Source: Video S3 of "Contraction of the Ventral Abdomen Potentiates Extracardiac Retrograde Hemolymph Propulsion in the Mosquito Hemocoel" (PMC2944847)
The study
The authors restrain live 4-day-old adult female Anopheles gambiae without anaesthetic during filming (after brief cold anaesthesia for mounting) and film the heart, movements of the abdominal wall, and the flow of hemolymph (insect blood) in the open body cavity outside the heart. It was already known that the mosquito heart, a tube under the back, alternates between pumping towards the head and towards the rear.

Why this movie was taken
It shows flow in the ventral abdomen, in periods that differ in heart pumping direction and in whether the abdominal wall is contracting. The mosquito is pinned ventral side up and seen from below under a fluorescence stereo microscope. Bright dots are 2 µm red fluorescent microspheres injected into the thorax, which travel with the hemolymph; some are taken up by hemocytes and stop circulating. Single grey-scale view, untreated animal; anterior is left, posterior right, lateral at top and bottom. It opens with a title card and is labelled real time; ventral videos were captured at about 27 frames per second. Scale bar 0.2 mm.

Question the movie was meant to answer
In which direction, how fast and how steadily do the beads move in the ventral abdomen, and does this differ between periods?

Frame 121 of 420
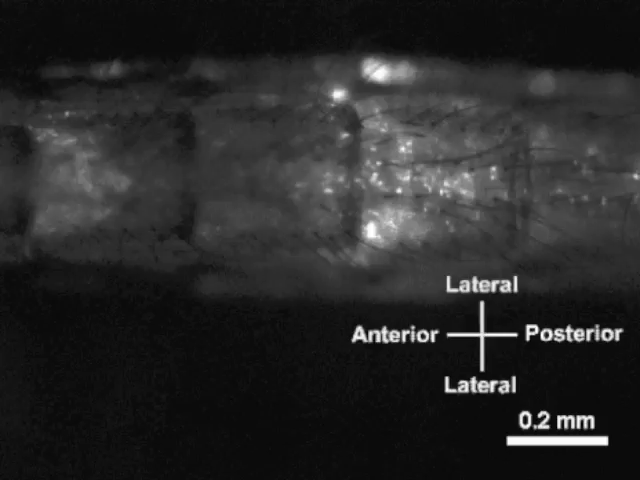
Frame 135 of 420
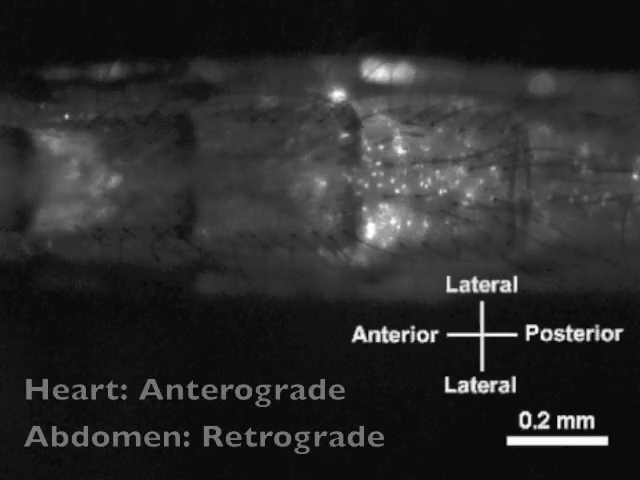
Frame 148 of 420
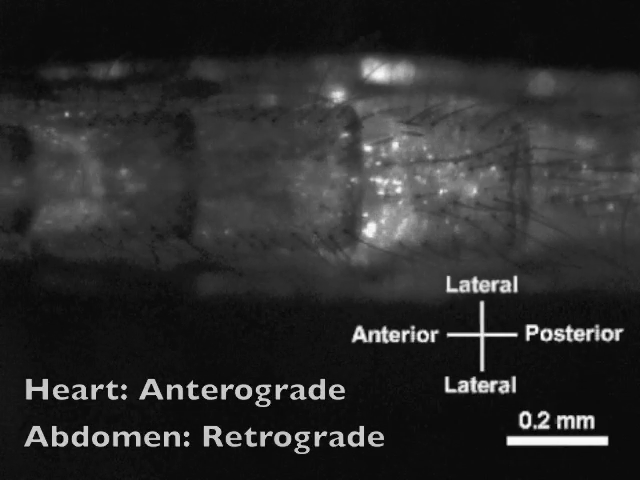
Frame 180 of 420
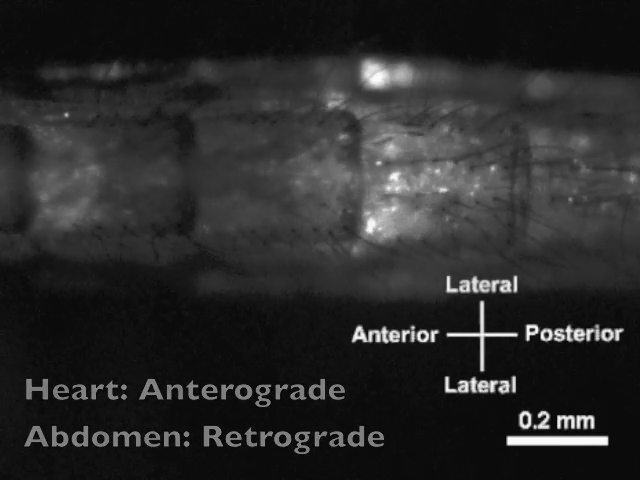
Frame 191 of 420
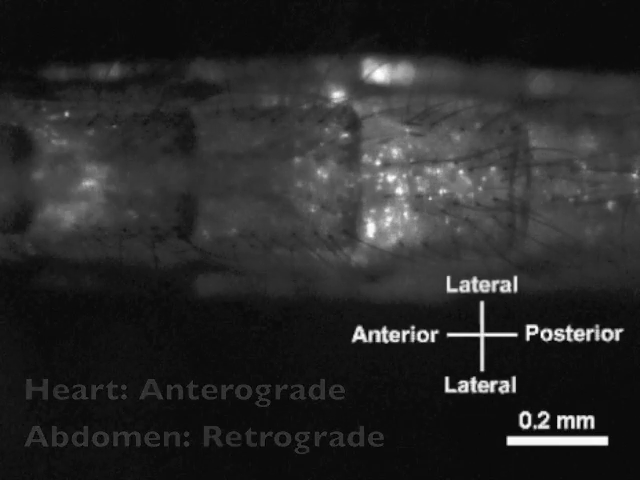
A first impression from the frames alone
Wall squeezes begin forward and run tailward, but relaxation does not follow the same order. Seen: in the squeezes followed in detail, forward beads blur about 0.15-0.25 s before the bead-rich segment. The forward border usually shifts before the bristles behind it, by about 0.1 s. After the last squeeze (frames 415-420) the bead-rich segment is sharp before the forward beads are. Inference: onset behaves as a travelling wave. Release looks more collective, or forward segments stay squeezed longer, which would limit backflow while the rear still contracts. The onset wave agrees with the caption; the different release order is not explained.

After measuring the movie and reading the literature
Squeeze and release both sweep tailward
In this film of a mosquito's belly the wall lets go from front to back, the same order in which it squeezes (4 of 4 squeezes), so the reported different release order is not there, although in one companion film the two front segments let go without a clear order.

A mosquito's belly wall squeezes in pulses that help move its blood tailward. The first reader saw that each squeeze begins further forward, which is right, and that relaxation does not keep that order, which the wall itself does not show in this film.

One result goes against a simple picture. In companion movie S2 the two front lobes squeeze in order in 5 of 5 squeezes but release in order in only 1 of 5. The sign changes with the tracking box, so this pair is unresolved.

I tracked bristles and segment borders rather than bead focus. They move inward by 1-6 pixels in four squeezes, peaking near frames 139, 178, 373 and 408. About every third frame is a repeat, so real sampling is 50 ms.

Onset runs tailward in 4 of 4 squeezes, at 71-143 ms per mm. Release does too, 4 of 4, at 112-176 ms per mm. From the forward segment to the bead-rich one, onset takes 69-107 ms and release 70-99 ms. Smaller steps are less tidy: mid segment to bead-rich segment, release is somewhat quicker than onset, and behind the bead-rich segment onset shows no order while release does. A collective release should have been visible: simulated traces of one squeeze gave 7 ± 21 ms per mm.

The claim rested on the last squeeze. There the forward wall was half released at frames 409-410 and the bead-rich wall at 411-413. Forward sharpness had regained its median by 409 but kept rising to 420. I infer that this slow gain, in dim and changing beads, looked like late release.

In side view (S1), where focus is not the readout, onset was 53 ± 11 and release 56 ± 15 ms per mm, tailward in 7 of 7 squeezes. In S2 release over all four lobes was tailward in 5 of 5, carried mainly by the rear lobe. In all, 16 of 16 release slopes are tailward.

What is seen is the order of wall movement in three films. Its cause is untested: nerve timing, twitch length and elastic recoil are not separated. Forward segments acting as a backflow stop found no support here or in S1; S2's longer front squeeze (5 of 5) depends on the box.

The paper already states that contractions start at the thorax end and travel tailward. In what I read, and in all its figures, it says nothing about release order. Ordered contraction and relaxation are known in crawling fly larvae. Half of the finding is the published result; the other half is not there.

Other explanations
1. Release collective along the whole wall. For: faster release than onset in the front seven patches here (106 vs 143 ms/mm), near-zero mid to bead-rich delay at 30% height in 2 of 4 squeezes, S2 front pair ordered in 1 of 5. Against: 16 of 16 positive release slopes; simulated null 7 ± 21 ms/mm. About 4%. 
2. Release partly collective in the front segments only. For: the same three results. Against: forward to mid-segment release here is ordered 4 of 4 (28, 81, 25, 54 ms); S1 shows no difference between onset and release slope; the S2 sign depends on the box and the front lobe is cut by the image edge. About 15%. 
3. Forward segments held longer as a backflow stop. For: in S2 the front lobe stayed squeezed longer than the next in 5 of 5 (from onset and release times), box-dependent. Against: not so here or in S1 (widths 167-195 ms); the mechanism was never tested. About 3%. 
4. The reader's release order came from focus and changing bead populations. For: wall order contradicts it, and forward sharpness passed its median at 409 yet was still rising at 420. Against: bead depth not measured. About 80% as the cause of the impression. 
5. Onset delay is only bead speed or focus. Against: seen in bristles and borders with bright beads suppressed and in side view. About 1%.

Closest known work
Nearest: PMC2944847 (opened; source): the same tailward contraction wave in the same movies; it gives no segment delays and no release order. 
PMC8134441 (opened, passages): Drosophila larval crawling, where contraction and delayed relaxation both propagate and an intersegmental circuit times relaxation; same kind of ordering, different animal stage and movement. 
PMC3616270 (opened, passages): start and end of contraction per segment in larval crawling waves; same kind of measurement, for locomotion. 
PMC6121077 (searched inside for abdominal contraction terms, no match): Anopheles circulation, intracardiac flow. 
PMC4829418 and PMC10409504: search results only. 
Left as new: only release delays for these three films (16 squeezes), an ordinary extension of the published wave.

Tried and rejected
Axial border motion in the main movie: below 1 px and mixed with drift. Sharpness as readout: too noisy. Small S2 patches: contradictory signs, replaced by larger lobes, whose front pair remains box-dependent. One S1 patch (x395) mistracked and removed; slopes barely changed. A larger S2 run returned no output and was split. My first wording, that onset and release delays match step by step, was dropped after a check. Side lead, untested: the foremost wall patch oscillates at 2.46 Hz in the period captioned heart retrograde and abdomen rest, within the retrograde heart rates plotted in Fig. S1F.

